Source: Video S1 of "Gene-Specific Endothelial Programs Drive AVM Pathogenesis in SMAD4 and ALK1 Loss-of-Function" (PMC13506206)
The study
The authors reduce SMAD4 or ALK1, two components of the BMP signalling pathway, by siRNA in human umbilical vein endothelial cells (HUVECs). They expose the monolayers to laminar flow and examine how the cells respond.

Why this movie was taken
It is one of three live migration movies of single-treatment monolayers (control siRNA, siSMAD4 or siALK1). The file has no caption and no treatment label. File order suggests the control siRNA, but this is unsure. Nuclei are labelled with the live dye SPY505, shown here in cyan; cell borders are not labelled. There is one panel, a field of 3×3 stitched tiles with 3 z-slices per position. Shear stress is low (0.6 Pa). The flow direction is not marked in the frames seen. Frames are 7.5 min apart for 48 h, and the clock is printed at top right. There is no scale bar in the frames seen.

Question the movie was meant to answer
How do endothelial cells in a monolayer move under low flow over two days, in which direction relative to the flow axis and how fast, and does this change with time?

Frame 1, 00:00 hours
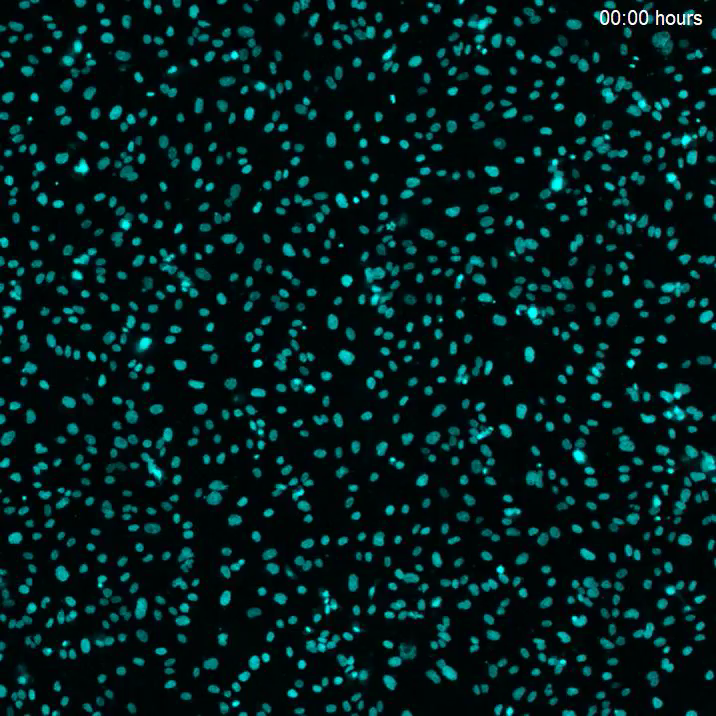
This is a sheet of human umbilical vein endothelial cells, the kind of lining that in a vessel bears the drag of blood. Endothelial cells sense shear through junctional complexes containing PECAM-1, VE-cadherin and VEGF receptors, as well as through ion channels and the cytoskeleton. In other work, sustained laminar flow makes them elongate, polarise and migrate along the flow axis, often upstream, by remodelling junctions without opening the sheet. BMP9/10 signalling through ALK1 and SMAD4 tunes this response, and losing either is linked to arteriovenous malformations. The movie tests how one such population, possibly the control, moves over two days at a low 0.6 Pa.

At time zero the cells show no obvious common axis: their SPY505-labelled nuclei are mostly round to short oval, with long axes pointing in many directions, as expected before flow adaptation. Nuclei fill the field densely, consistent with a near-confluent layer, although unlabelled borders mean gaps cannot be excluded. Some cells have much larger nuclei, perhaps polyploid or spread senescent cells. Scattered tight clusters with small, very bright bodies are probably crowded or overlying cells, some with condensed, dying nuclei. A single frame cannot show speed or direction; those must come from following nuclei.

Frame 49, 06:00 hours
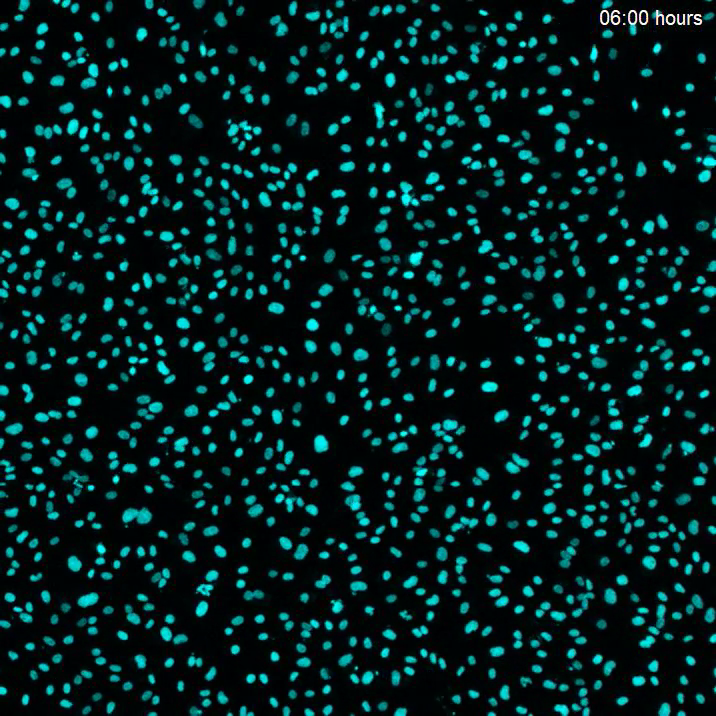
The endothelial cells already migrate with a shared bias, exchanging neighbours within a densely populated layer. Hour by hour about 45% head toward the same side and only 13% the opposite way, at a median of roughly 0.6 nuclear length per hour. Large-nucleus cells go further: one with a single nucleus and another with two touching nuclei each travel roughly seven lengths, on divergent paths. Such motion probably combines Rac-driven protrusion, actomyosin pulling and VE-cadherin junction turnover. Several cells divide in the first four hours, their plates splitting into paired daughter bars.

At 05:15 nearly thirty scattered cells suddenly change state together. Within one 7.5-minute interval their nuclei brighten by over a quarter, while the other thousand do not, so focus or general dye uptake cannot explain it. Many then barely move, and one crowded group vanishes between 05:53 and 06:00, leaving a bare patch. They have probably died, with chromatin condensing or membranes admitting more SPY505, before flow stripped them off. The synchrony suggests a shared insult, such as a bubble or flow surge, which nothing here reports.

Nuclei still have almost no common axis, so the bias precedes nuclear alignment. With flow unmarked, it cannot be called upstream.

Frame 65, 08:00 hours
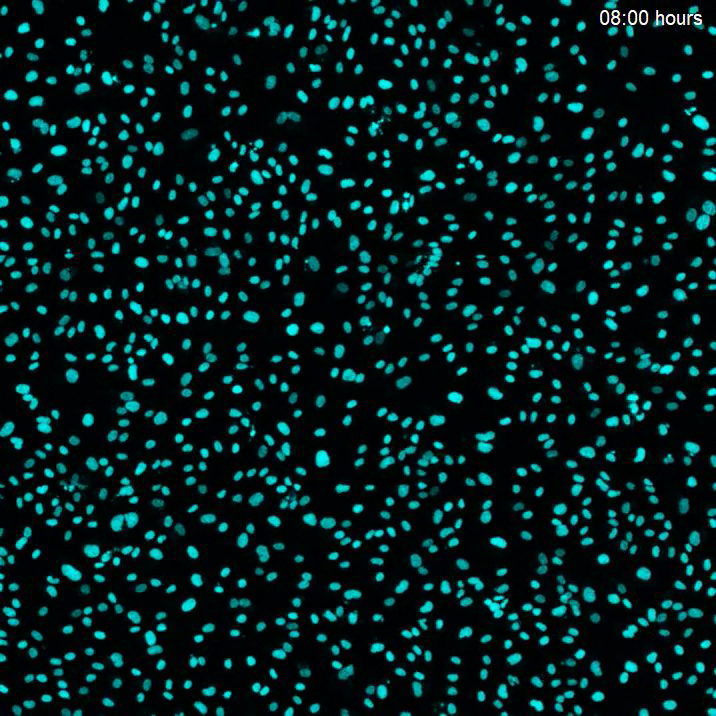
The endothelial cells keep migrating and partly refill the bare patches left by the cells lost around 05:15-06:00. Most of the remaining brightened cells also disappear by about 07:15, as expected if they were dead and only loosely attached; the number of nuclei in the field stays near 1,070, about 6% below the start. The widest nucleus-free space shrinks modestly as neighbours spread and crawl into it, probably because lost contact frees their edges to protrude.

The shared bias persists but is loose: about 45% of cells move toward the same side and 14% the opposite way, with the rest crosswise, at roughly half a nuclear length per hour. Beside a sparse area, two neighbours travel nearly at right angles, and their pace changes at different times. Local cues, such as free space, pulling by neighbours and each cell's own Rac polarity, therefore still compete with whatever sets the bias. Large-nucleus cells remain among the fastest, some covering three to four lengths in two hours.

Nuclei show only a trace of a common axis. The tight rosette of nuclei loosens, probably as crowded cells spread into the layer. Small bright bodies elsewhere suggest continued cell death, although SPY505 alone cannot prove apoptosis.

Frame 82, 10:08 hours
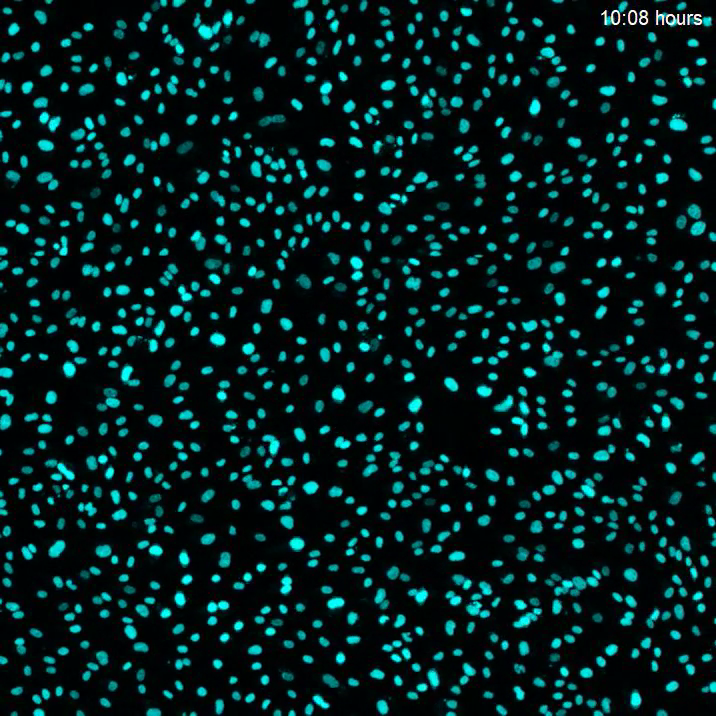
A second batch of endothelial cells abruptly fails and the layer opens a gap where some of them sat. At 10:08 about thirty scattered nuclei brighten by over a quarter within one 7.5-minute interval while the rest keep their intensity, just as at 05:15. Until 10:00 two large touching nuclei, probably in one binucleate cell, creep slowly with the shared movement. At 10:08 their site is empty, and a bright, smeared nucleus lies about five nuclear lengths away, opposite to the shared course. This smear is probably the same cell tearing loose and being carried or pulled aside; a recoil of living cells is less likely, because cells around the gap hardly shift. Loss of membrane integrity or adhesion would fit, but the trigger is unseen. If flow carried the cell, the layer has been migrating upstream; that remains a guess.

Away from the gap, about 40% of cells move toward the shared side and 16% the opposite way, a somewhat weaker bias than in the first hours, at about half a nuclear length per hour. Nuclei remain mostly unaligned. The rosette's remains mostly disperse after 09:00, with dying fragments probably washed away.

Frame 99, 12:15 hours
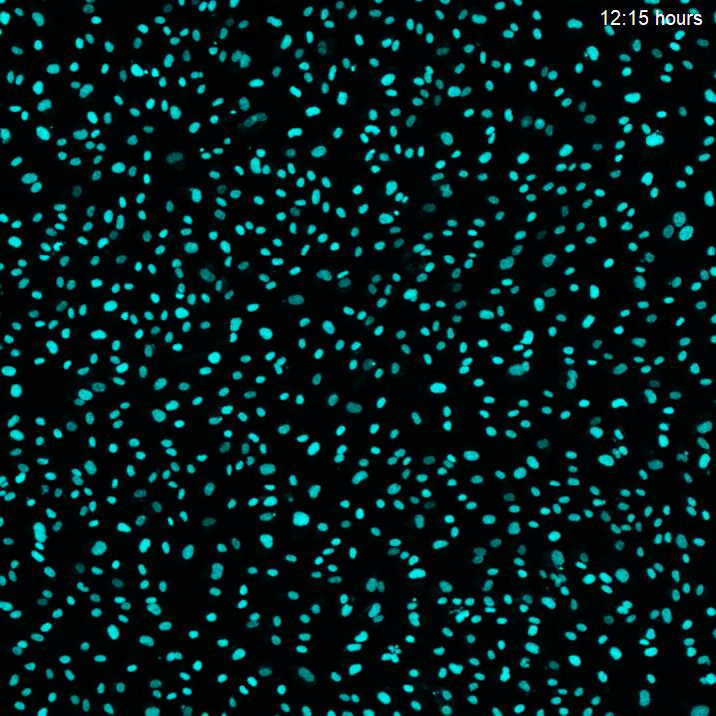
The endothelial layer sheds its dead cells and heals the gap. The smeared, displaced nucleus and two more large nuclei beside the gap are gone by 10:15, so the touching nuclei did not survive. Other cells that brightened at 10:08 linger as compact bodies, and many disappear together near 11:15; almost nine in ten are lost within two hours, against about one in seven tracks of ordinary nuclei. In all, the field loses close to 100 of its 1,050 nuclei. This fits death followed by removal under flow rather than release of tension in living cells.

The widest nucleus-free space in the gap shrinks slowly until about 11:00, from a radius of 3.1 nuclear lengths to 2.8, then faster, to the earlier background of about 2 by 12:00. Nuclei from several sides spread into it, some against the general course, so free space can override the bias. Lost contact probably frees these border cells to extend Rac-driven lamellipodia and rebuild VE-cadherin junctions.

Elsewhere about 38% of cells move toward the shared side and 19% the opposite way. Nuclei begin to show a faint preference for the migration axis: about 45% lie within 30° of it, where chance gives a third.

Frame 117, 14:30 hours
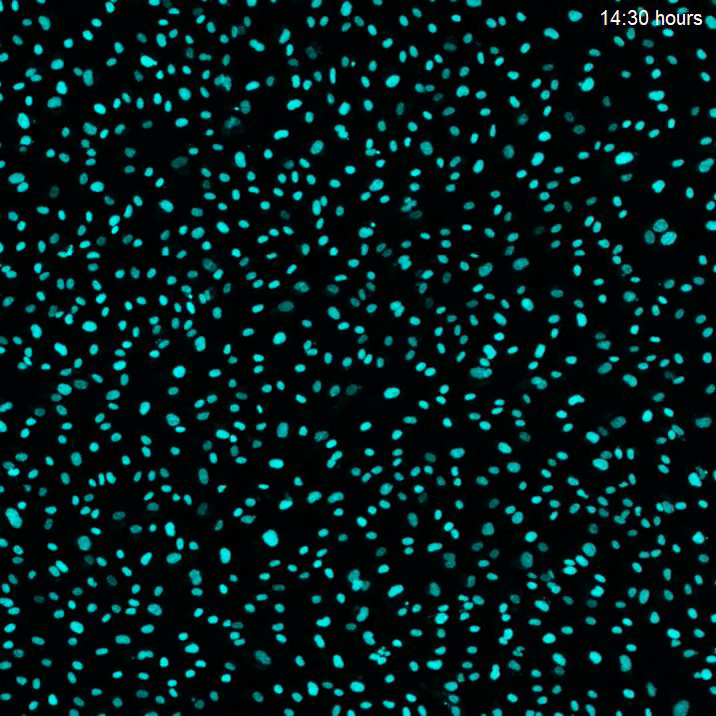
The endothelial cells continue as a loose collective in which the shared direction is only a bias. About 45% travel toward the common side, 18% the opposite way and the rest crosswise, at a median of just over half a nuclear length per hour. Large-nucleus cells are faster and more directed: several cover 3.5 to 4 lengths in 2.25 hours, though one heads some 40° off the common axis. The giant multinucleate cell, almost stationary earlier, now creeps nearly two lengths. Such differing distances and directions cannot come from drift.

The persistence of the fast cells suggests stable Rac-driven front-rear polarity, probably coordinated by VE-cadherin coupling and biased by shear. The flow direction is unmarked, so upstream and downstream movement cannot be distinguished. Nuclei keep a weak preference for the migration axis, about 45% within 30° of it and 23% within 30° of the crosswise direction, without becoming longer. Alignment thus starts as rotation of ordinary oval nuclei, after the migration bias was already present.

No comparable mass loss or gap appears, and a residual sparse patch narrows only slightly. Bright fragments persist in crowded clusters, so clearance of probable dying cells remains incomplete.

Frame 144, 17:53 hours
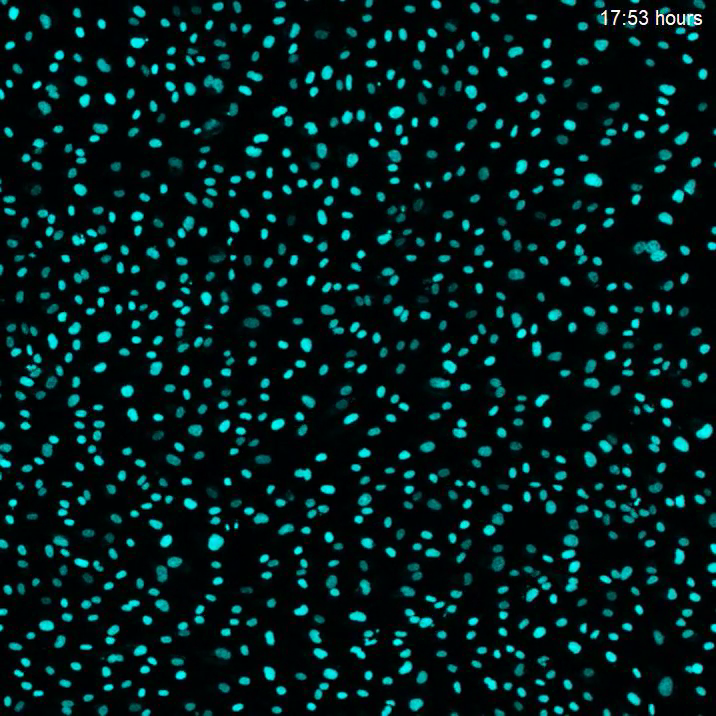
The endothelial layer partly loses its one-way bias, although its large-nucleus cells keep going. Across the sheet 37% of cells now travel toward the common side and 29% the opposite way, so net advance falls to about a tenth of a nuclear length per hour, although median speed stays near half a length. Cells therefore move back and forth along one axis more than in one direction, as if they sense the axis before agreeing on a front. Conspicuous large-nucleus cells cover about 4.5 to 5 lengths in 3.4 hours, mostly along the shared course, so following them alone exaggerates the collective. The giant multinucleate cell manages only about two.

Shear and neighbour coupling may set this axis, with local forces steering each cell. Nuclei retain a weak tendency to lie along it, about 46% within 30°. Inside the giant cell, the separate nuclei become a tighter, overlapping group, probably through cytoskeletal forces acting on LINC complexes.

Division, which had become rare after the first hours, picks up again: compact plates split into paired bars several times in this interval, and one such pair lies beside a large-nucleus cell near 17:53. No new rupture appears.

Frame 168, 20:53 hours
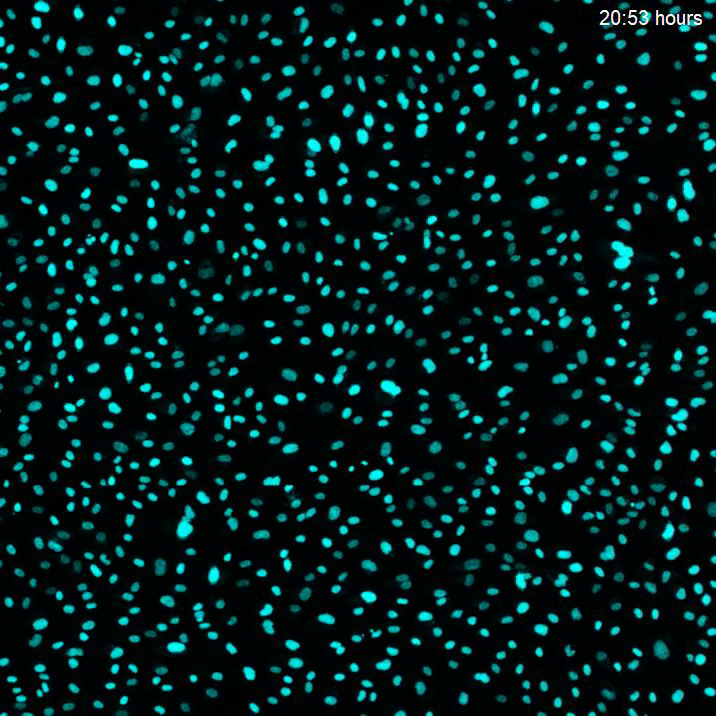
Many endothelial cells now divide among the migrants, and at 20:53 a third batch abruptly fails. At least ten metaphase or anaphase figures can be followed in these three hours; in one, parallel bright bodies seen by 19:23 become separated small nuclei by 20:53. Most daughter pairs separate roughly along the migration axis, unlike the variably oriented divisions of the first hours, so spindles may follow the same cue that turns the nuclei. Low flow has clearly not made every cell quiescent; the space left by lost cells may release some from contact inhibition.

Collective direction remains weak: about 41% of cells move toward the common side and 28% the opposite way, although large-nucleus cells still cover up to about five nuclear lengths. Nuclei lie within 30° of the axis in just under half of cells, a slight but real excess over the chance third.

Between 20:45 and 20:53 the giant cell's nuclei brighten sharply together with about thirty scattered nuclei, including other large ones. The remaining 870 do not change, so this is not focus or illumination. It repeats the pattern of 05:15 and 10:08, where brightened cells were lost within two hours, and probably marks acute injury or death from a shared, unseen cause.

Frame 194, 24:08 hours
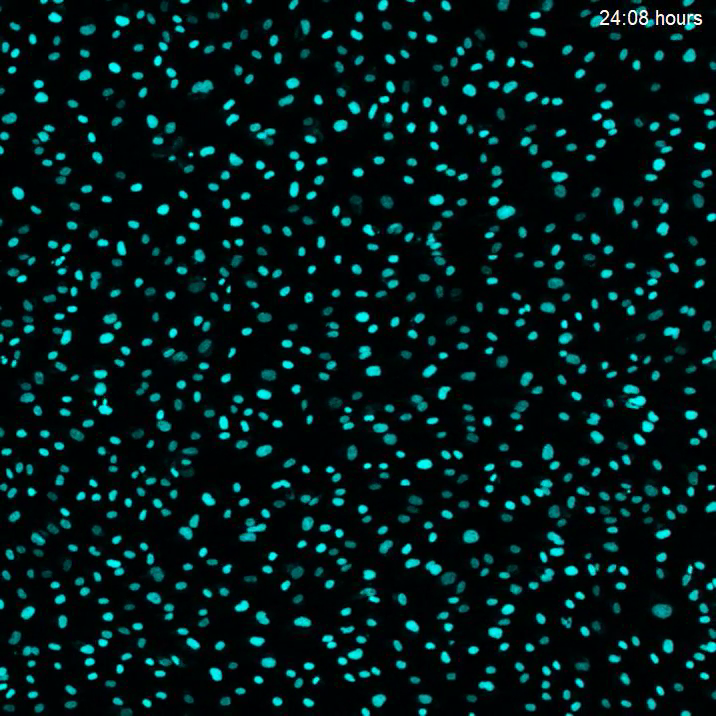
The endothelial layer loses the giant multinucleate cell and most of the others that brightened with it. The giant cell's nuclei stay bright until about 21:23, shrink and fade by 21:38, and leave a faint ghost of the spread cell with a long tail. This ghost keeps its place until about 22:45 and is gone by 23:15. Nuclear content thus disappeared while the cell body was still spread, so death with membrane failure is more likely than rounding and detachment of a living cell; flow then probably removed the remnant. Over nine in ten of the cells that brightened at 20:53 are gone within two hours, against about one in nine of the rest, so their brightening was not a transient of focus. Nuclei in the field fall from about 950 to 870, and neighbours only partly reoccupy the vacated area.

Direction begins to return: in the last two hours 46% of cells move toward the common side and 22% the opposite way. Large-nucleus cells cover up to about five nuclear lengths, some slowing late. Division continues, again mostly with daughters separating along the migration axis. A lobed, fragmented nucleus persists, probably a dying cell.

Just over half of nuclei now lie within 30° of the migration axis, so alignment is emerging after a day.

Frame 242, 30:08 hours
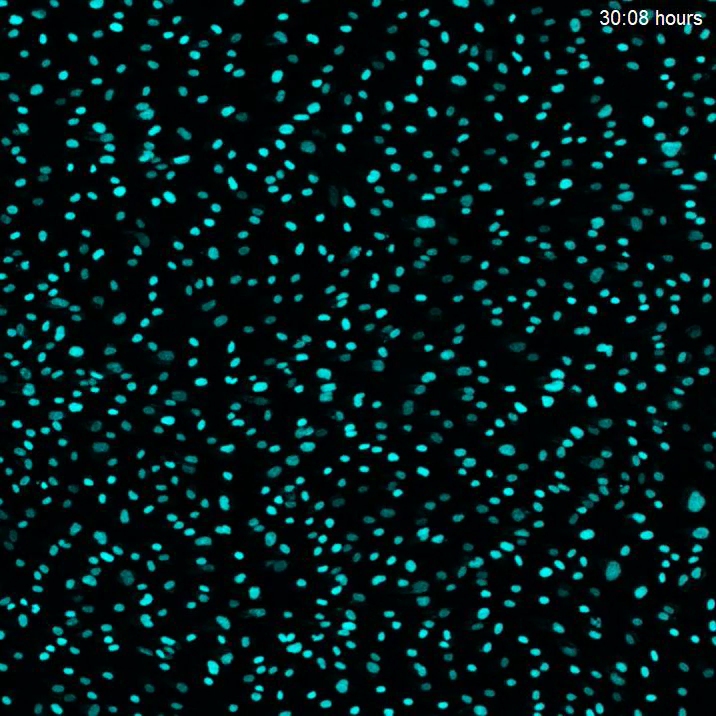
The endothelial cells become a truly directed collective as their nuclei turn into line. The fraction moving toward the common side rises from about half to 70%, while the opposite way falls to 11%. Net advance peaks near half a nuclear length per hour around 28:00-30:00, several times that of 14:00-22:00. Median speed rises only slightly, to about 0.6 length per hour, so cells mainly agree on a direction rather than run faster. Several large-nucleus cells cover seven to eight lengths in six hours, and one nearly eleven. Shear probably now dominates local steering, with VE-cadherin coupling helping neighbours agree.

Over the same hours the share of nuclei within 30° of the migration axis climbs from 53% to 66%, against a chance level of one third, while their shape stays short oval. The nuclei rotate into line without lengthening, probably through actomyosin and microtubules acting on LINC complexes.

The fragmented nucleus, probably a dying cell, creeps about 2.5 lengths the opposite way, arguing against uniform drift. If flow is pushing it, the living cells are moving upstream; neighbour forces could equally explain this. Divisions continue frequently, most daughters separating along the migration axis, and nuclear numbers recover slightly to about 900.

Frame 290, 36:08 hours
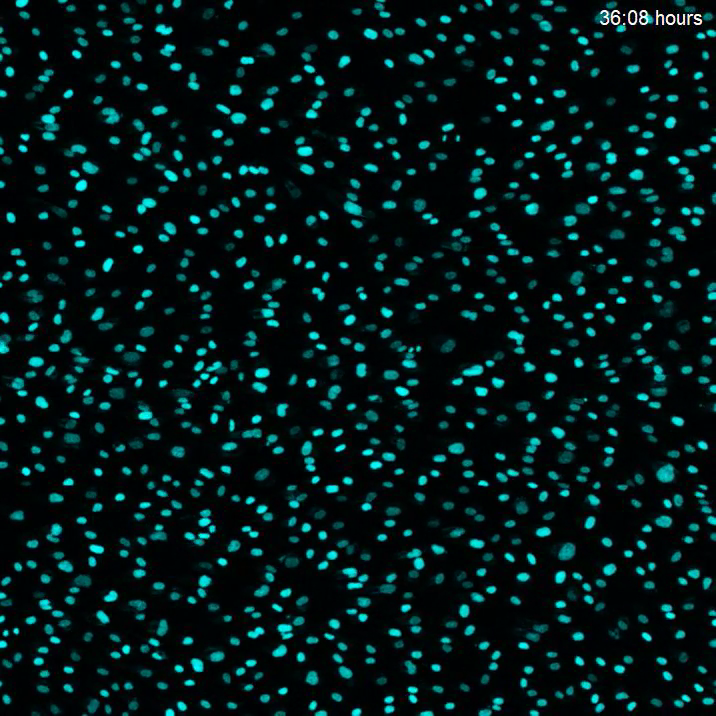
The endothelial cells hold their directed migration, and their nuclei stay aligned with it. About two thirds of cells move toward the common side and 11-16% the opposite way, with a net advance of nearly 0.4 nuclear length per hour. Median speed eases from about 0.6 to 0.5 length per hour. One central large-nucleus cell covers about 7.5 lengths in six hours and pauses on the way, so individual pace still fluctuates; another moves about 6.5 along much the same axis. Shear therefore probably sets the direction while neighbours modulate pace and heading.

About 70% of nuclei now lie within 30° of the migration axis and only about one in ten lies crosswise, although they remain short ovals. Alignment thus reaches near its full extent well after migration began, as a slow rotation rather than stretching.

Dividing cells remain scattered through the sheet, their daughter bars mostly separating along the same axis. A cluster of small bright fragments appears among central cells by 36:08, probably one cell dying. No new rupture or mass loss is evident, and nuclear numbers rise slightly, so division now at least balances loss while the collective keeps moving.

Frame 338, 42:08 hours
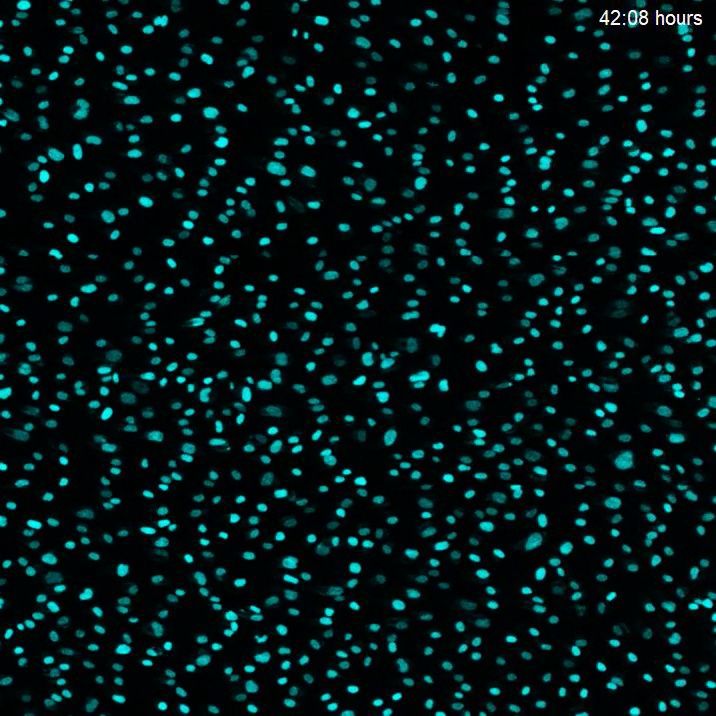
The endothelial cells keep migrating collectively along the shared course, with wide differences in pace but no sheet-wide stop. About 70% move toward the common side and 11-15% the opposite way, at a median of about half a nuclear length per hour, while some large-nucleus cells cover nearly seven lengths in six hours. Directional agreement creeps up further by 42:08, as if shear-biased polarity increasingly outweighs local steering.

Nearly three quarters of nuclei now lie within 30° of the migration axis, the strongest alignment so far, yet they are hardly longer than at the start. The layer has therefore adapted its orientation but not obviously its nuclear shape. Nuclei stack briefly in short crosswise files near the centre around 38:08-39:08, then spread apart; cells probably bunch behind slower neighbours and slip past by VE-cadherin junction turnover.

At 37:00 about a dozen scattered nuclei brighten together, and most disappear within an hour or two. This is a smaller repeat of the earlier synchronous losses, probably injury or death from a common but unseen cause. The remaining cells close the spaces without an obvious gap. Divisions continue, including a clear one at about 36:53 whose daughters separate along the migration axis.

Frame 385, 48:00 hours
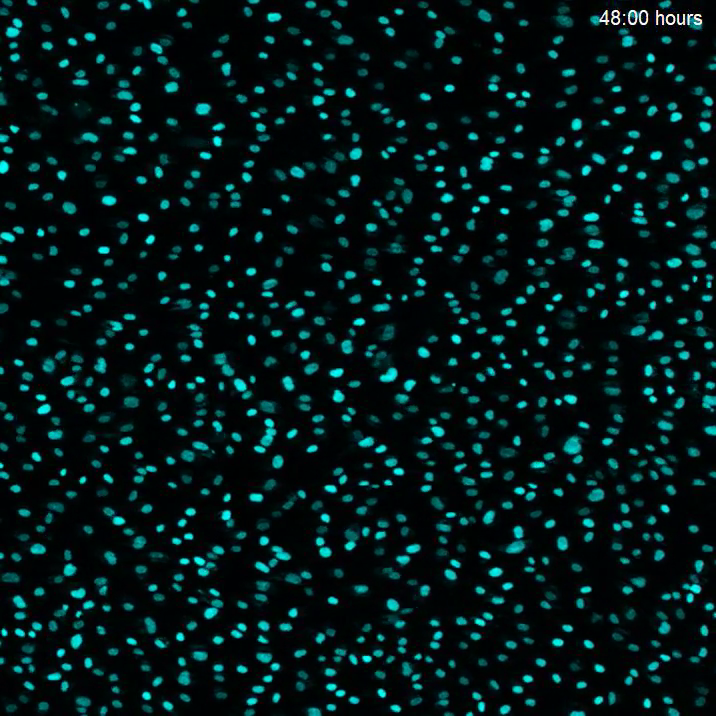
The endothelial cells are still migrating on their shared course at 48 hours, but the whole sheet is slowing. About 70% move toward the common side until 44:00 and 60% in the last two hours, against 11-17% the opposite way. Median speed falls from nearly 0.5 nuclear length per hour to about 0.35, roughly half that of the opening hours. Direction thus outlasts pace. The largest nucleus still advances about five lengths, surging and slowing, while others nearly stop in the last hour; shear probably biases polarity while adhesion and neighbours set each cell's speed.

About 70% of nuclei lie within 30° of the migration axis, and they remain short ovals. Alignment has levelled off without nuclear elongation.

At 47:23 a dozen scattered nuclei, many of them large, brighten together, and nearly all are gone by 48:00, against 3% of other tracked nuclei. Some leave faint ghosts, two drawn out away from the shared course. These cells probably died and were stripped off; if flow stretched the ghosts, the living cells move upstream, but this is inference. Division continues at a low rate, and with about 960 nuclei the layer stays densely populated without a large gap. Whether the movement is upstream remains unproven.

